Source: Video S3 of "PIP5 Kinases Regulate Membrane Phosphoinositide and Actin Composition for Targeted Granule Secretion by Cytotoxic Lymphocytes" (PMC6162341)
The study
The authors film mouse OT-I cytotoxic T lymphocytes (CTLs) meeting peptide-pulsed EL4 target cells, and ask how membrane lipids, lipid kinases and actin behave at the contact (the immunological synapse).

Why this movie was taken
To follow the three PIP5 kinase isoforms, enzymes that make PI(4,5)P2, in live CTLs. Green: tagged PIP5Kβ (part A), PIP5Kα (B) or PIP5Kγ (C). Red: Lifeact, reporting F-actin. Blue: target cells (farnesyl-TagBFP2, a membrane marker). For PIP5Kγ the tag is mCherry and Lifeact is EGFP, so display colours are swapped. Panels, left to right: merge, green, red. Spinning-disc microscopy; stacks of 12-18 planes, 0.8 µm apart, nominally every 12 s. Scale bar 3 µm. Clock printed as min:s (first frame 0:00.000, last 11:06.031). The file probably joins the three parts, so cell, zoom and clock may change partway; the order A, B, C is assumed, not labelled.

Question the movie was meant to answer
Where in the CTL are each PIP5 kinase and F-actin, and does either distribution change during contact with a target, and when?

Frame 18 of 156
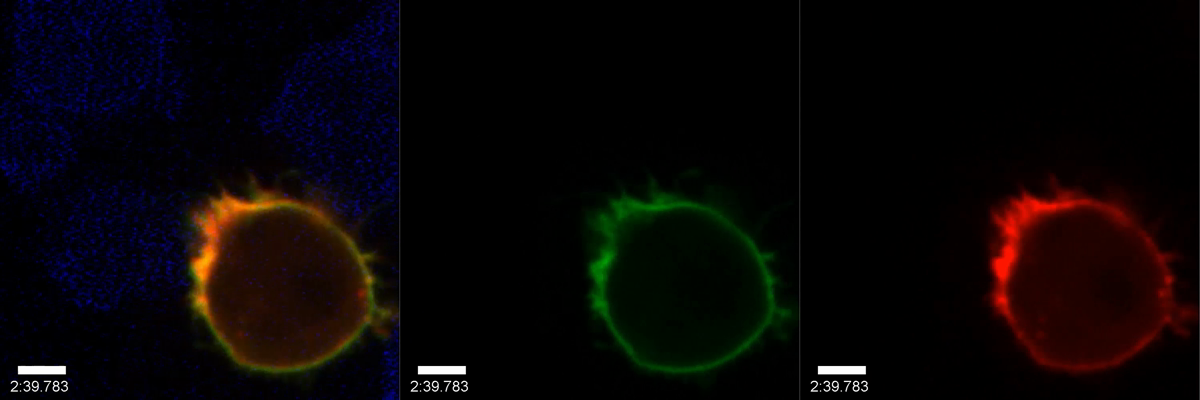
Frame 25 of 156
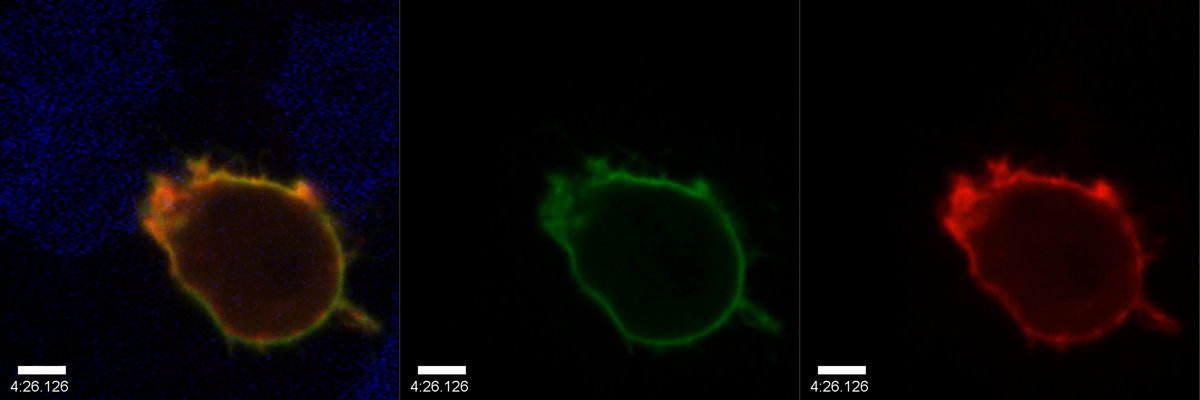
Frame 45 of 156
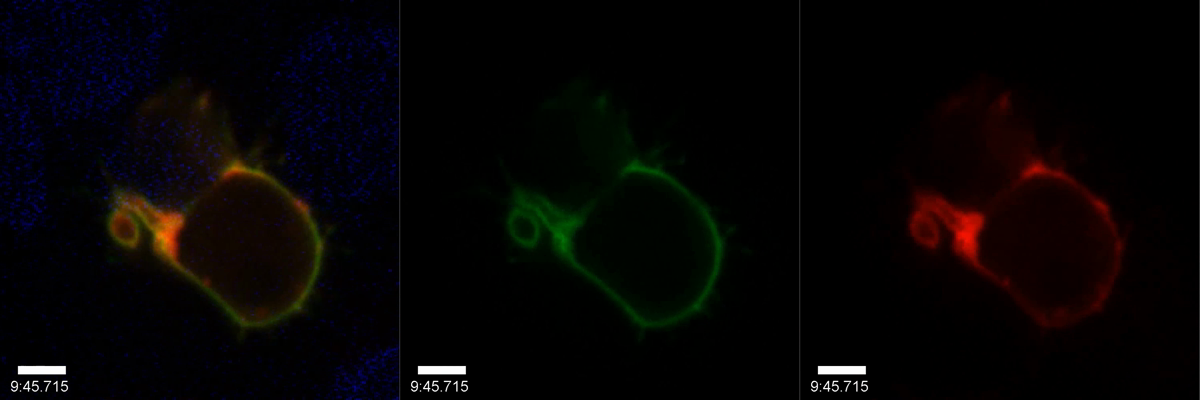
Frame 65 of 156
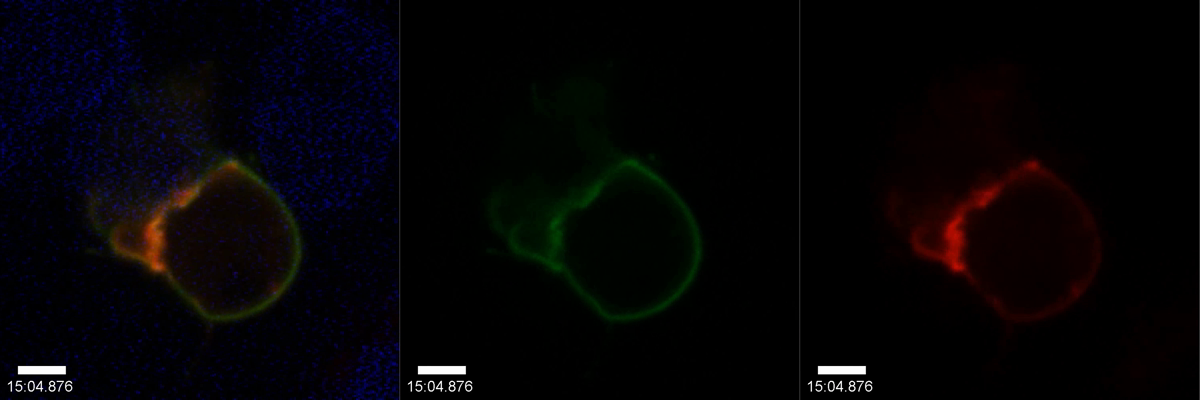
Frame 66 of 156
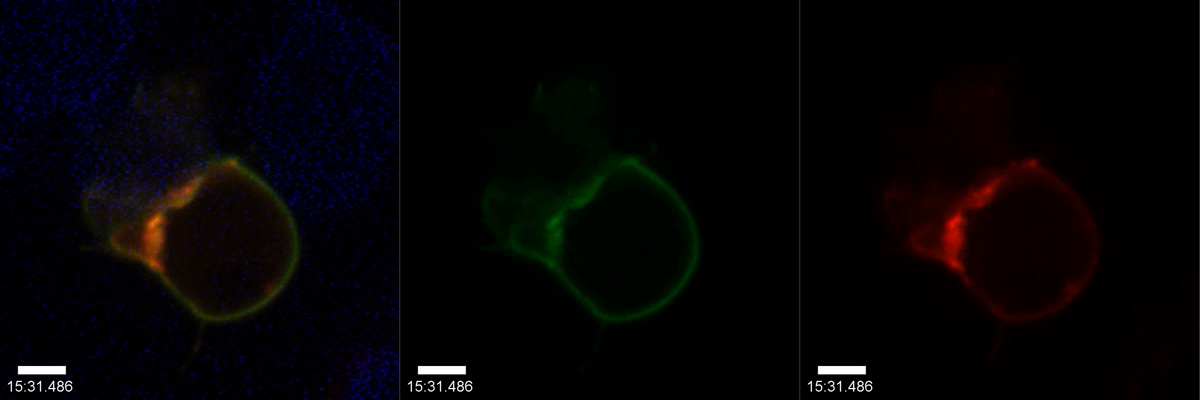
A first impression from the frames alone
PIP5Kβ is already low at the nascent synapse while F-actin there is still strong. Frames: from 6:39 to 7:59 an actin strand still crosses the contact, while the kinase line there is already weaker than at the rear. By 8:25-8:52 both are sparse. Inference: kinase loss may precede and permit actin loss, with residual PI(4,5)P2 or another isoform holding the cortex for about a minute. The PIP5Kα cell does not show this order, so it could be specific to the isoform or the cell. Tilted membrane could also produce it.

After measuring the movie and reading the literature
Kinase dims while actin stays: timing unresolved
In the one PIP5Kβ cell filmed, the kinase line at the killer T cell's contact is dimmer than on the rest of the cell while actin is still bright for about 80 seconds, but the last large drop hits both together, and the movie cannot tell early kinase release from the effects of blur, membrane tilt and different starting levels.

The tests that would settle this cannot be run here: an inert membrane marker in the same cell, whole stacks, more PIP5Kβ cells, and unsaturated early actin. What follows is one cell in one plane.

A cytotoxic T cell clears actin from its contact with a target before secretion. The source paper proposes that PIP5 kinases leave as membrane charge falls, so PI(4,5)P2 is not renewed. The first reader saw the PIP5Kβ line go faint while actin was still strong, and suggested that kinase loss precedes and permits actin loss.

The picture is real. In 4 of 4 sampled frames from 6:39 to 7:59 the kinase peak is 0.45-0.69 of rear cortex and Lifeact 2.5-3.6 times rear; small shifts of the traced line do not change this. It begins at about 4:52. By 8:52 both are low.

Its timing is ambiguous. Lifeact begins far above rear, at the display ceiling, and kinase about twofold above, so kinase would cross the rear level first even in a joint decline. The last large drop is joint: both stand at 0.20 of their frame-21 value at 8:25. Yet before it, kinase is proportionally lower than actin in 6 of 8 frames and reaches half about 53 s sooner, and frame 21 as reference favours synchrony because kinase had already fallen by then.

Geometry is ambiguous too. Integrated across the line, kinase is 0.75-1.05 of rear in 7 of 8 frames from 4:52 to 7:59, and 0.49 at 6:39. Probes that stay on the membrane also read below rear at actin-high contacts: tethered kinase-dead PIP5Kβ 0.64, phosphatidic acid 0.94 and 0.69. Against this, PIP5Kβ integrated values at 6:39-7:59 are below those controls' 0.96-1.18 in 4 of 4 frames. The controls are three frames from two cells.

Other probes read below rear with actin high in 4 of 4 cells with such frames. The charge probe Kras+8 is 0.30-0.40 with actin 2.2-4.0, which would fit early release; Tubby at 0.34 with actin 2.16 speaks against residual PI(4,5)P2, but its display is clipped. The PIP5Kα cell is not clearly below rear while actin is high, as the reader said. PIP5Kγ offers no actin-high frame.

The paper states, for this cell, that kinase depletion (2:00) slightly preceded actin depletion (2:13), that both peaked at 8:26, and that onsets in 22 conjugates were almost simultaneous (Figs 3 and 7). Earlier work reported PI(4,5)P2 lower than a farnesyl marker at this synapse.

Verdict: observation confirmed in one cell; order already in print; a minute-scale lag neither shown nor excluded; cause and mechanism untested.

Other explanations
1. Real early partial loss of PIP5Kβ from the contact (about 40%). For: all the AGAINST items above; Kras+8, the charge probe, is 0.30-0.40 (integrated 0.20-0.49) with actin 2.2-4.0 in 4 of 4 frames of one cell. Against: kinase returns to 0.69 at 7:05; the last drop is joint; one plane. It would agree in order with the paper. That it permits actin loss is untested.
2. Residual PI(4,5)P2 holds the cortex: untested for this cell. In one Tubby cell the probe is 0.34 while Lifeact is 2.16, which speaks against it, but the display is clipped to black, biasing low values down.
3. Another isoform holds the cortex: untested. PIP5Kγ 0.59-2.20 with Lifeact 0.40-1.33 in one cell, with no actin-high frame, oblique contact and swapped fluorophores.
4. Isoform-specific order: cannot tell. PIP5Kα (n = 1) goes 1.79/3.24, 0.94/2.48, then 0.34/0.35 (frames 81, 83, 86), rebounding to 0.87/1.30 and 1.00/2.18 (88, 90). Joint drop, never clearly below rear while actin is high: this agrees with the first reader.
5. Display saturation (affects frames 13-20 only), misregistration (zero shift), bleaching (rear kinase falls slowly, divided out): do not explain frames 33-38.

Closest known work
PMC6162341 (source paper, passages opened) is the nearest: same cell, same order (kinase slightly before actin; 13 s in the example, 7 s in the means). Left as new: only the 4:52-7:59 state, with kinase below and actin above rear, which is neither shown nor described, in one cell. PMC4448150 (passages opened): PI(4,5)P2 at the CTL synapse lower than a farnesyl-EGFP membrane marker, with actin depletion; the passages give no PIP5K and no kinase-actin lag. PMC6470250 (passages opened): later review restating that PIP5K dissociates and PI(4,5)P2 is not replenished; no new timing in those passages. PMC4865508 (abstract only): review of PIP5K in T cell activation.

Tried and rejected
My first draft said the two markers halve together and that there is no lag; the numbers in a check do not support that (half reached about 53 s apart; kinase lower in 6 of 8 frames), so it is withdrawn. I also withdrew that PIP5Kγ 'does not show' the state (no actin-high frame) and that the probe-below-actin offset is informative by itself (choosing actin-high frames nearly guarantees it; it reverses once actin clears: PA frames 56-60, K138A 123-126). Failed or dropped: polar kymograph (array error); first rear contour, outside the cell (replaced); phosphatidylserine frames 141-146 (bad masks) and Tubby 18-20 (poor rear cortex); 'matched actin elsewhere', 4-19 points per frame, mostly protrusions, though contact kinase was lower in 13 of 13 frames. Phosphatidylserine frame 140 read 0.81 with Lifeact 1.12. Retained probes after actin clears also read low by integration (PA 0.40, 0.56; K138A 0.55, 0.43), so low values late are not by themselves proof of release. Active tethered kinase not measured (bright perinuclear pool); mmc2 not opened.

